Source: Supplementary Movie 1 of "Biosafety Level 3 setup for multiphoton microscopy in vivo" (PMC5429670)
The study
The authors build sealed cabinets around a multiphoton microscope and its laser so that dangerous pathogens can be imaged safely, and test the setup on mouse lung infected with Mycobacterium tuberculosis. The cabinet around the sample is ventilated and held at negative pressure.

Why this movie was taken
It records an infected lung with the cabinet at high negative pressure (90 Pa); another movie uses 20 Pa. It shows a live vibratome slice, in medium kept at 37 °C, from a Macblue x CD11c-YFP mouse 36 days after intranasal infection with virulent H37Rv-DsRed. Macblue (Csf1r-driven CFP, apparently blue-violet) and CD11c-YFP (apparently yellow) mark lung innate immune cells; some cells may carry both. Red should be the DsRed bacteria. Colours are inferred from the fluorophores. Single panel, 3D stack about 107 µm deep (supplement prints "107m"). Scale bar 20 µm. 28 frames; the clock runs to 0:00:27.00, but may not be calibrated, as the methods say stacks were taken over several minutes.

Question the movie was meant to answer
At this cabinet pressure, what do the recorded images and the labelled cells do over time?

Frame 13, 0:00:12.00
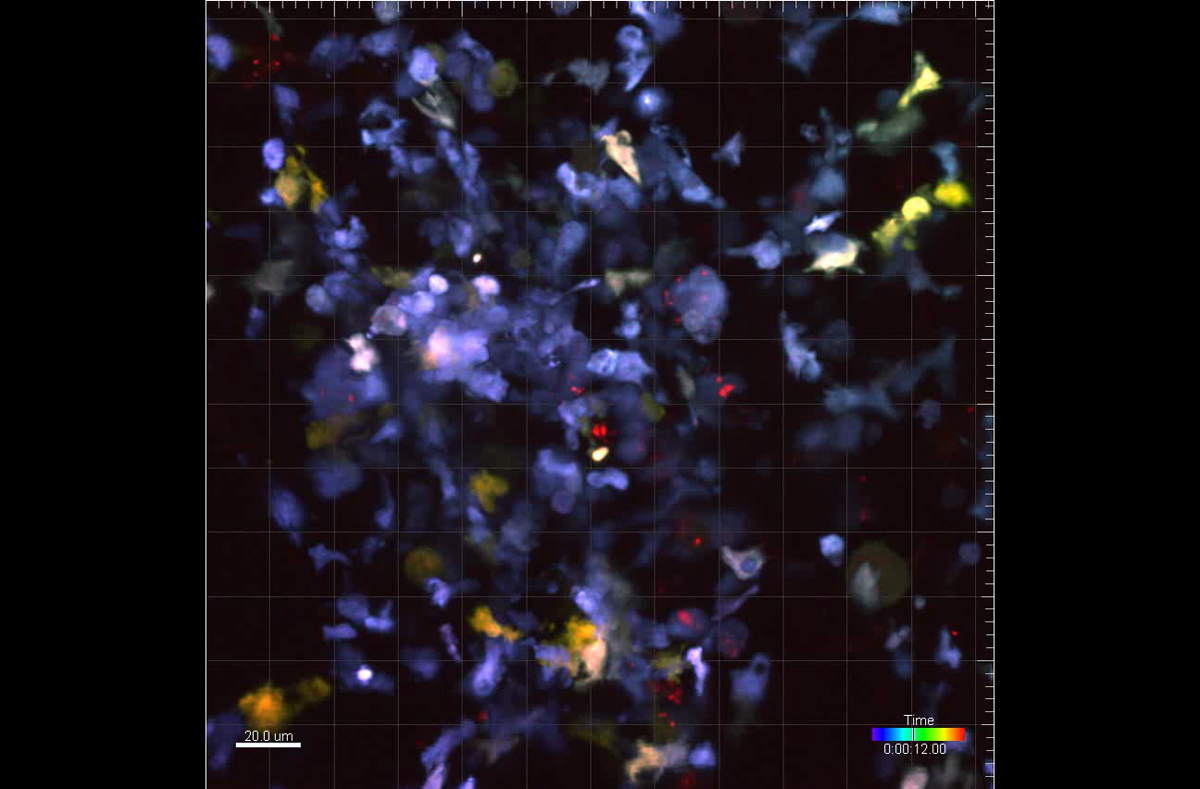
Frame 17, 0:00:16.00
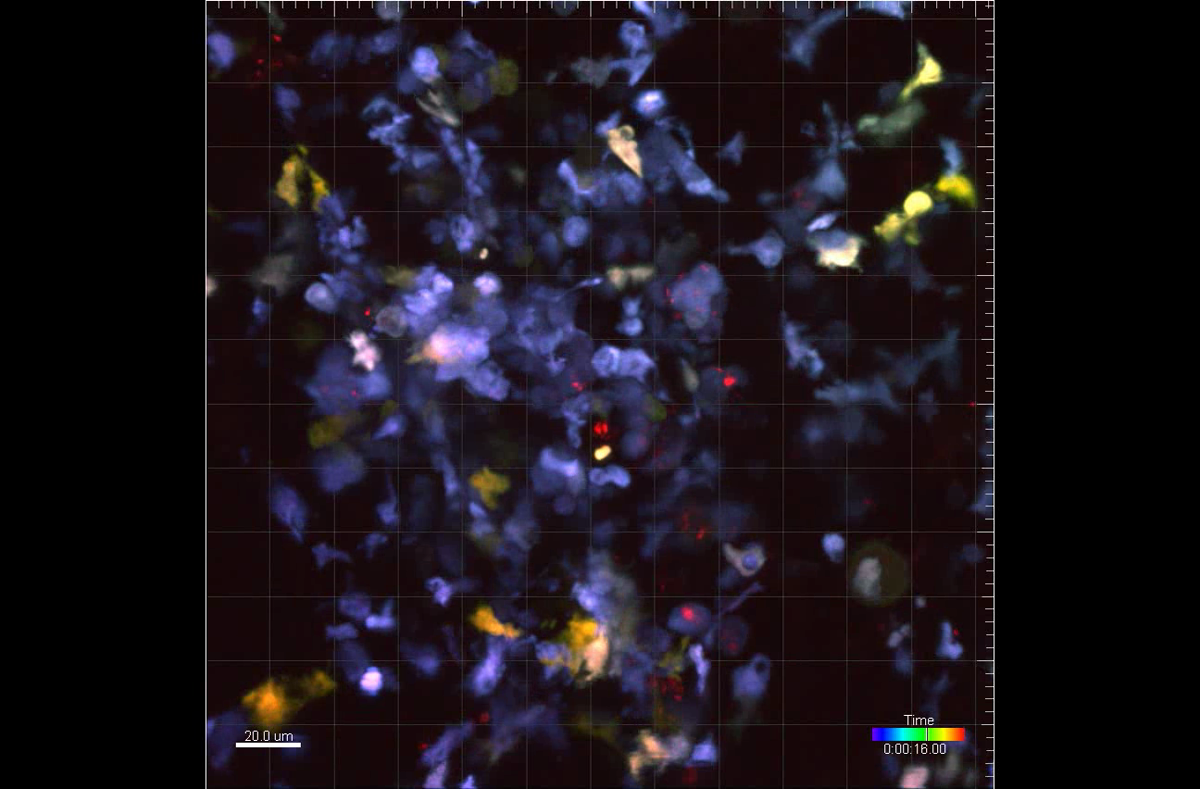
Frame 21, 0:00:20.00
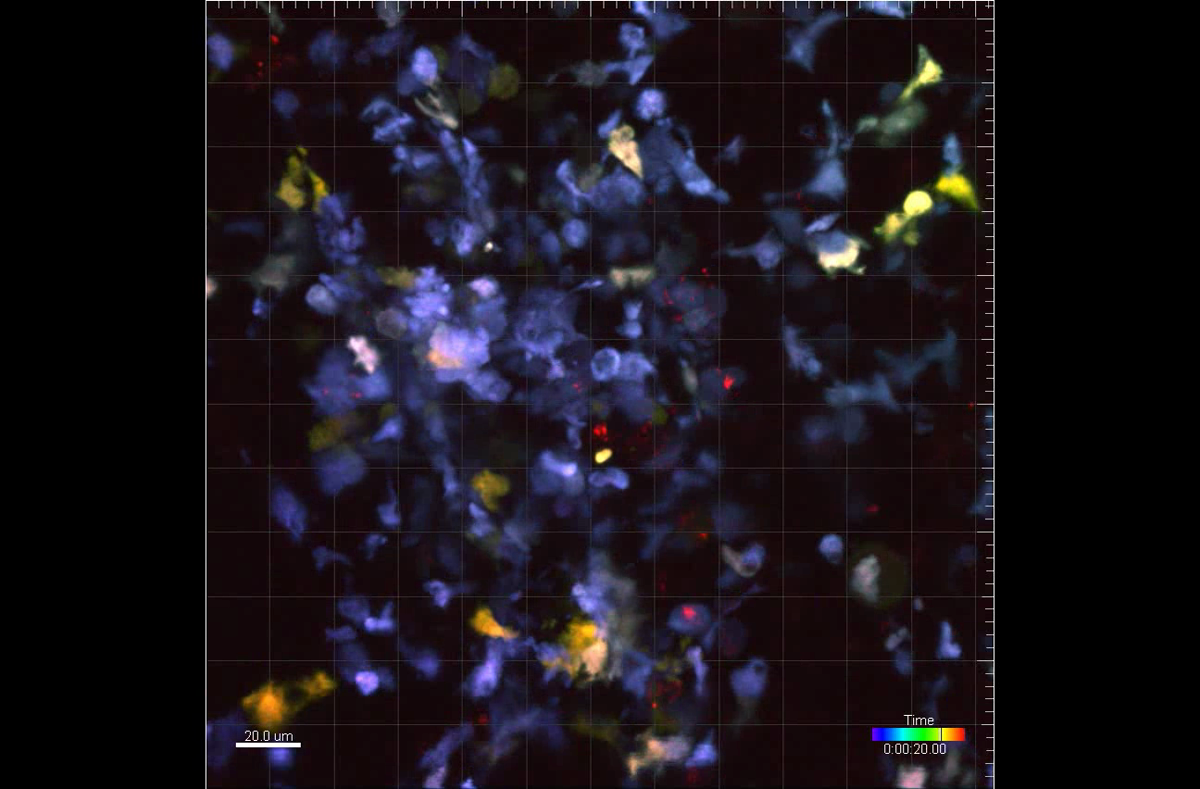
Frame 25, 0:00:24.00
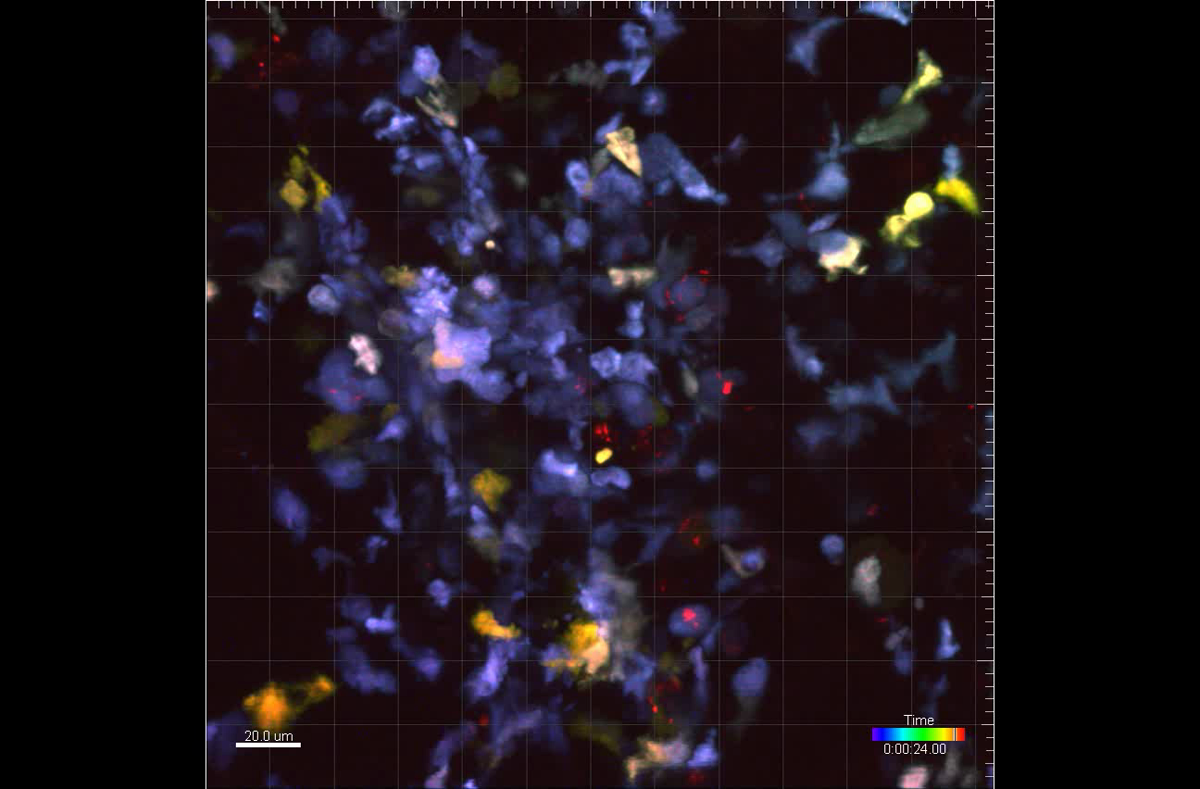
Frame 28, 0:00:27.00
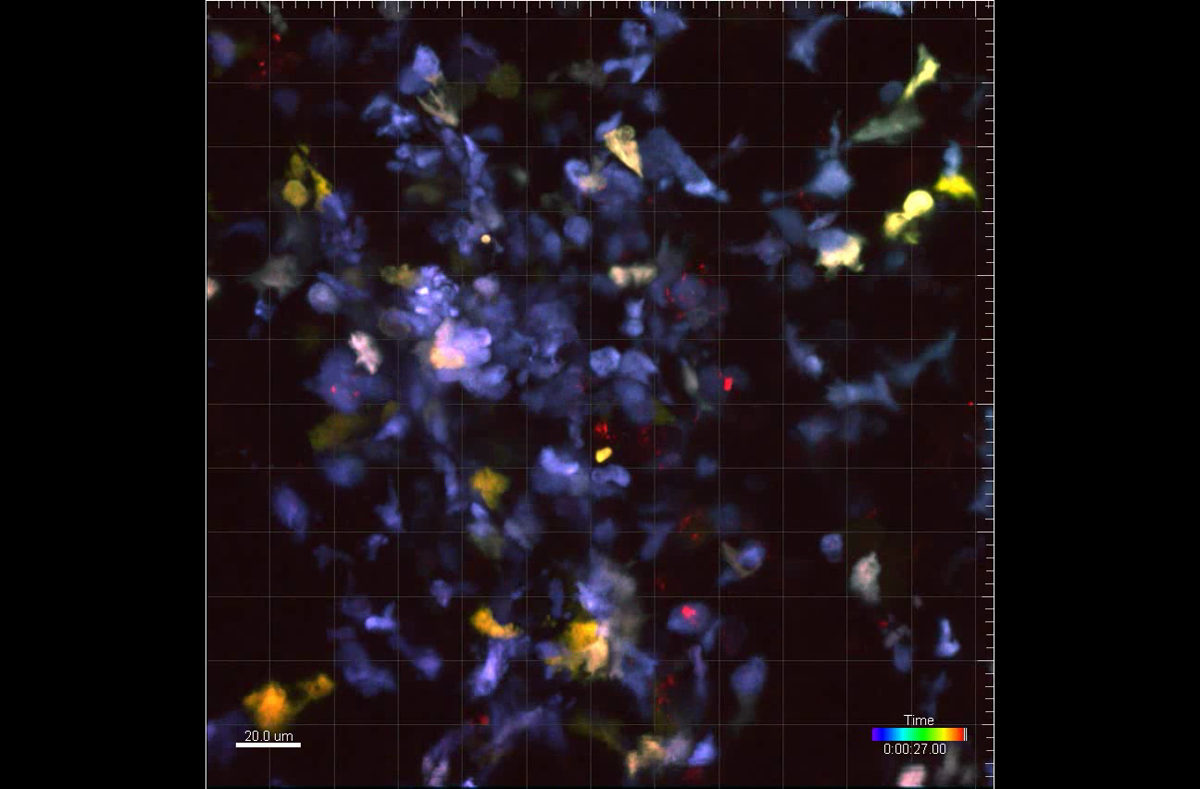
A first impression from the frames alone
Bacilli stay in a border-like arc after their bright cell's CFP disappears. Seen: the cell's CFP collapses around frames 19-21 while neighbours remain visible. DsRed puncta then stand out along the edge of a faint round body and keep nearly the same layout to the last frame. Inference: sudden cytosol leakage with bacilli still held in membranes or matrix would look like this, and could be necrotic death of an infected macrophage. A bright overlying cell moving off would also uncover them. The stable arc suggests a surface, such as a cell cortex, vacuole wall or alveolar border.

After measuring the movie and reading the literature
Infected lung cell fades; nearby bacteria stay put
In a live slice of tuberculosis-infected mouse lung, one bright immune cell lost its fluorescence in place within two frames while the red bacteria at the spot barely moved; it probably burst, but losses were no commoner beside red signal than elsewhere, and one cell in uninfected lung faded the same way.

When a macrophage-lineage cell's membrane fails, soluble CFP should escape within minutes, while bacilli held in membranes or debris need not move. The first reader proposed this for one cell beside the aggregate. The two tests that would settle it, raw z sections and a death dye, do not exist here, so the mechanism is inferred.

The fade is real. Blue over the cell reads 134 at frame 19, 89 at frame 20 and 61 at frame 21, with green falling in step; four neighbours do not drop like this. Frame 20 is a dimmer version in almost the same outline, and the signal does not reappear within about 22 um. Five of five puncta keep their mutual distances within about 1 um.

The reading needs trimming. Most of the arc was visible long before, and at least one faint round body was there beforehand at its later brightness. The left puncta lie at or outside the bright cell's early edge. I think most of the arc more likely belongs to a dim neighbour or septum.

Two other red-bearing sites fade likewise. One in the same movie fades at frames 11-12 and keeps its red signal. One in the stable 20 Pa movie becomes a ghost and is gone by frame 19; red returns there above background from frame 21, after dropping to background level at frame 20, and its puncta are not shown to keep position. These three were chosen because they fit, so they give no rate.

Counts weigh against infection as the cause. In the main movie abrupt in-place drops are 33 of 3672 peak-frames away from red and 14 of 1628 near it. The red label is weak, since it also marks uninfected lung. One cell in uninfected lung also fades in place. Slicing, unoxygenated medium or light could kill cells.

Counts also raise the stack-slip rival. There are 26 abrupt losses in this agitated 90 Pa movie, against 2-6 in the others, and another blob vanishes at about the same moment. But only 4 of 203 peaks halve after frame 19. I put membrane failure at 60%, and z loss at 30%.

The source paper uses this movie for image instability; I found no report of cell loss in the text read, Fig. 3, the supplement text or the stills on pages 6 and 9. The nearest opened paper shows Mtb trapped in ghost cells in culture, and abrupt GFP loss in dying mouse macrophages is known. What is left as new is the lung-slice setting, in two or three cells. Interest is modest.

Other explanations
1. Left the imaged depth, or stack/slice slipped in z: about 30% for the main event. For: 90 Pa agitation stated by the authors; 26 abrupt losses here against 2-6 in each other movie (fields, zoom and cell numbers differ); losses cluster at frames 6-7 and another blob vanishes at frames 19-20. Against: only 4 of 203 peaks halve after frame 19, co-located red stays, and the like event in stable Movie 4.
2. Bright cell crawled off sideways: about 5%. Its edge was mobile at frames 15-19; but the signal is lost out to 70 px with a partial middle frame.
3. Bleaching or display scaling alone: under 2%; neighbours do not step.
4. Most of the arc belongs to a dim neighbour or a septum: about 65%; compatible with death of the bright cell.
5. Death from slicing, low oxygen or light rather than bacilli: not excluded; one uninfected-lung cell faded likewise.

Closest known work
Nearest: PMC7210277 (passages opened): live imaging of Mtb in THP-1 cells; pyroptosis and necrosis mainly in infected cells, some bacteria spreading and others trapped in the ghost cell. Same: bacilli at the site after lysis. Differs: human culture with death dye.
PMC5682879 (passages opened): cultured mouse macrophages in pyroptosis swell and abruptly lose GFP/tdTomato. Same: sudden reporter loss. Differs: toxin trigger, no bacilli.
PMC5350509 (passages opened): Mtb in leaky, PI-positive human macrophages that keep their shape; culture, long times.
PMC5319838 (passages opened): Mtb grows in dead macrophages, 10 min frames; culture.
PMC4509513 (passages opened): zebrafish granuloma macrophage necrosis releasing mycobacteria; tissue-scale.
PMC7735758 (passages opened): lung-on-chip; no matching event in those passages.
PMC3069075 (search only): atypical death of Mtb-laden mouse macrophages.
Left as new: only the setting, a lung slice from an infected mouse seen at stack-by-stack resolution, in two or three cells.

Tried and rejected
Sideways escape: not supported. Frame jump: at most 1.1 px. Bleaching/scaling: neighbours do not step. Infection-linked loss: no excess near red in the main movie (33/3672 v 14/1628); Movie 4 gives 5/1146 v 4/428, but one dying cell supplies at least two distinct hits; Movie 3 1/2263 v 3/1471; Movie 2 5/373 v 1/486. Peak-frames are not independent and the red label fails in uninfected Movie 2, so no rate is claimed. Automatic hits include cells that move or change shape. Movie 4 puncta: r=0.14, best 0.31 at a 10 px shift, far shifts up to 0.30, so position is not preserved by this test; red at the site falls to background level around frame 20 and recovers. Movie 4 swelling (4148, 4432, 5434 px, frames 16-18) is unreliable: mask touches neighbours and is clipped.

